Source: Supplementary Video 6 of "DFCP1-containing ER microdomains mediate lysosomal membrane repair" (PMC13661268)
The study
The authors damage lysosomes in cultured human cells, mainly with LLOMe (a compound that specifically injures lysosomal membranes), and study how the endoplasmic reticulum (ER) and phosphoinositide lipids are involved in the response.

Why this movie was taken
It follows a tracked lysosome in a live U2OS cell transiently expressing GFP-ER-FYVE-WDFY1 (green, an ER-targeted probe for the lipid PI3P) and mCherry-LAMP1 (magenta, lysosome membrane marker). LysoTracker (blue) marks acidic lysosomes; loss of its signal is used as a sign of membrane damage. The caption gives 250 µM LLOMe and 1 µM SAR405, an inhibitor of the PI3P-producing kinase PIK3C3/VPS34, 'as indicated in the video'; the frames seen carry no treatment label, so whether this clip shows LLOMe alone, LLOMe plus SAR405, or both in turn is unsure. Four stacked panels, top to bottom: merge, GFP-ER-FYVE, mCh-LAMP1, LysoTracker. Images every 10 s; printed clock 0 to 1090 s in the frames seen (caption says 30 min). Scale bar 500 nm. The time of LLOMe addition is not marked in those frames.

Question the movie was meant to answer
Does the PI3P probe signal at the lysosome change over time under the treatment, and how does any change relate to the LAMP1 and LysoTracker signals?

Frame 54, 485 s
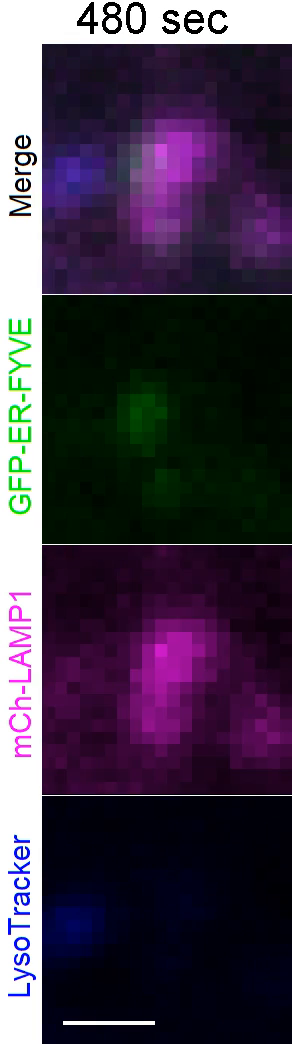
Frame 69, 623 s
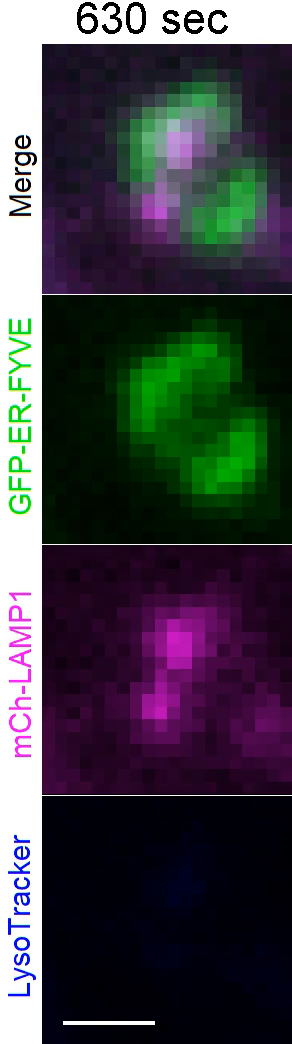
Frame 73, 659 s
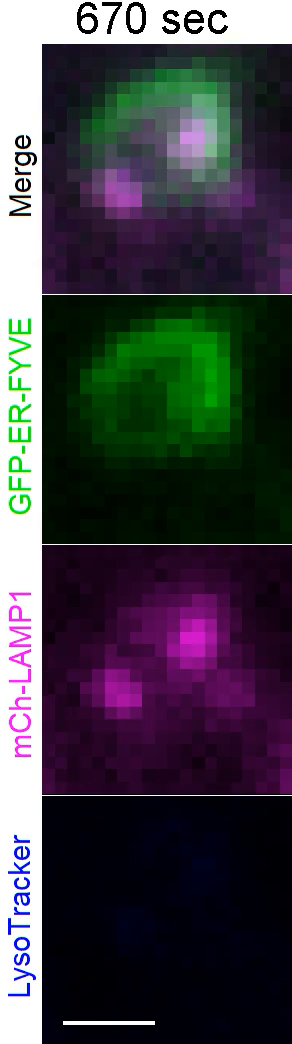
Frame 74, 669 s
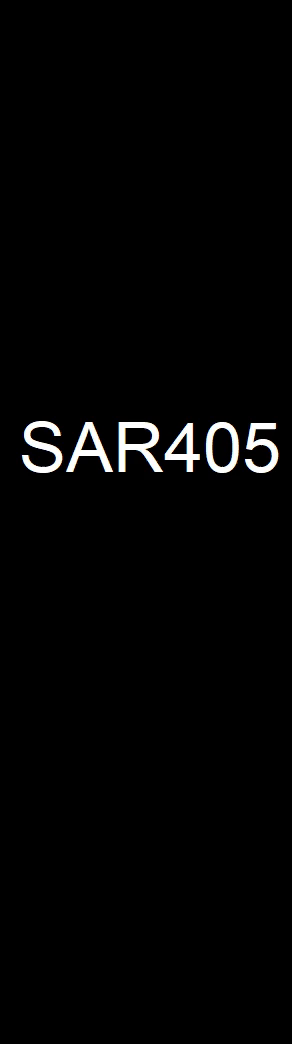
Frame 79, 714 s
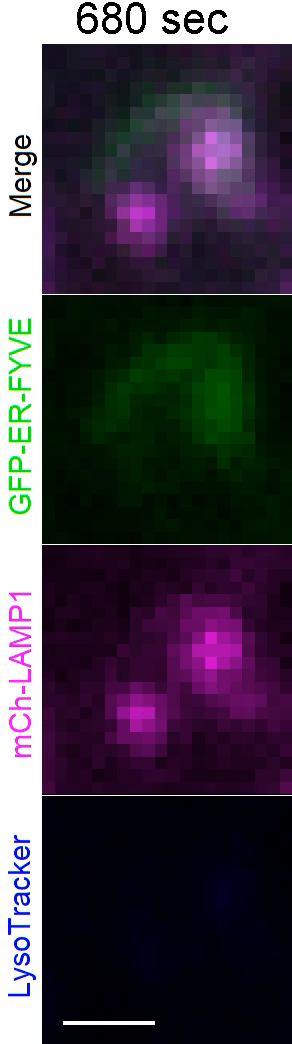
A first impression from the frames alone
ER-anchored PI3P probe grows as two opposed arcs that join into a ring enclosing more than the lysosome. Seen: one ER-FYVE patch lengthens outside the LAMP1 core while a second forms across from it over LAMP1-poor space. Both brighten in parallel (590-630 s) and look like one nearly closed ring, roughly 800 nm across, at 660 s with both LAMP1 foci inside or at its edge. Known: omegasomes are PI3P-rich ER domains that form rings, and VPS34 makes PI3P at autophagy sites. Inference: this may be a lysophagy-like enclosure or an ER cup around a cluster of injured lysosomes, rather than PI3P coating one lysosome's limiting membrane. Growth from opposite sides, instead of expansion from one focus, is the less expected part. A single tilted cup cut through focus, or contacts promoted by the probe itself, could give the same picture.

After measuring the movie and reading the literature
Two PI3P arcs beside injured lysosomes become ring
In one filmed event after lysosome injury, a lipid marker anchored in the endoplasmic reticulum brightened as two patches on opposite sides of a small lysosome cluster and then filled in to look like one ring; whether the two patches began separately or belong to one membrane cannot be told from this clip.

What could not be tested comes first. This is one event, without volume or ER marker, so whether the two arcs are one membrane or two is open. The SAR405-only movie and the figure images were not seen.

Injured lysosomes attract patches of ER carrying the lipid PI3P. Here an ER-anchored PI3P probe appears next to a lysosome that has lost LysoTracker. Two arcs stand on either side of the LAMP1 foci from 520 to 630 s, become a C at 640 s and a nearly closed ring at 660 s. Both brighten in parallel, well above noise and below saturation. After the SAR405 card the signal falls by about half in the next frame. The ring's ridge is about 570 nm across; it holds one LAMP1 focus, crosses a second and leaves a third outside, and its centre carries LAMP1 signal. Enclosure of more than one lysosome is possible, not shown.

The arcs appear already about 550 nm apart, close to the final ring size, though their centroids do drift apart slowly (454 to 558 nm, p=0.001). I first favoured a single tilted ring or cup. A simulation went against it: evenly labelled rings, bands and cups gave smaller spacing and shallower gaps than observed, and angular profiles showed no clear rotation. The biggest step in coverage came with a 33% rise in total signal; only the final closure was flat. Patchy build-up on a collar of nearly set size, then filling in, fits best, at about 50%; two separate sites fusing gets about 25%.

Repeats are limited. With ER-FYVE the sequence was in 0 of 14 bright blob histories in Video 3 and not in the Video 4 lysosome; Video 2 shows rings but at 20 s spacing. With DFCP1, 2 of 2 movies show related forms: Video 12 goes bar, ring, two pieces, and Video 11 shows several patches rearranging on one lysosome.

The source already reports ring-shaped ER-FYVE domains that seem to wrap lysosomes and DFCP1 domains that encircle parts of them. It ties them to repair, with LC3 later and more lysophagy without DFCP1, which argues against a lysophagy cup. The nearest paper opened, PMC6739445, reports multiple omegasomes coalescing on mitochondria. What remains new is a small detail of one event. Observation confirmed; opposite-side growth unproven.

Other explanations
1. Two independent PI3P sites on opposite sides that spread and fuse, about 25%. For: deep gap (20-39%), growing centroid separation and signal, filling of the right-hand sector in 20 s, precedent in mitophagy. Against: spacing already near final size, early second patch vanished and returned at another angle.
2. One evenly labelled ring, band or cup seen at changing tilt (my first preference), about 12%. Simulated with R=287 nm, three focal depths and five tilts: no case gave the observed picture. Rings gave 340-481 nm spacing and valleys of 0.45-0.89; bands 340-476 nm; cups mostly one peak. Observed: 548-693 nm, 0.20-0.39. Not excluded: a sharper point spread than assumed, since the real one is unknown, or uneven label.
3. Lysophagy enclosure, about 7%. Against: source reports incomplete wrapping, LC3 later than DFCP1, more lysophagy in DFCP1 knockout. No LC3 here, so not tested.
4. Probe on one PI3P-rich endosome or swollen lysosome, about 5%. For: ER-FYVE also marks vesicles. Against: separate elongated arcs; LAMP1 foci inside and on the ring.
5. Splice, saturation or display artefact, about 1%. Adjacent-frame correlations 0.45-0.95, no card between frames 57 and 73, no saturation. Probe-promoted contacts cannot be tested here.

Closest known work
Nearest: PMC6739445 (opened at passages). In ivermectin mitophagy multiple omegasomes formed on mitochondria and coalesced into one structure that engulfed its target. Same: several ER-linked autophagy sites on one target, joining. Differs: mitochondria, DFCP1/LC3, engulfment shown.
PMC13661268 (source, opened at passages): same rings, wrapping, dynamic partial encirclement; no two-arc sequence in the passages read.
PMC10329651 (opened at passages): DFCP1 spot grows into a ring, expands, constricts; single focus.
PMC9562894 (opened at passages): omegasome puncta expand to circles up to about 1 um.
PMC10561555, PMC7617826, PMC13328759: search abstracts only.
Left as new: one event of opposed ER-FYVE arcs at near-final spacing becoming a ring beside damaged lysosomes.

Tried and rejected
Even ring, band or cup at changing tilt: simulated, did not match spacing or gap, so my first explanation was lowered. In-plane rotation: not found. Hole counting in Video 2 mostly picked gaps in the ER network; counts not used. Component sizes in Video 12 merge pieces in some frames. Circle fits to two-arc frames have 56-85 nm residuals and presuppose a ring. Fig. 1 not viewable.

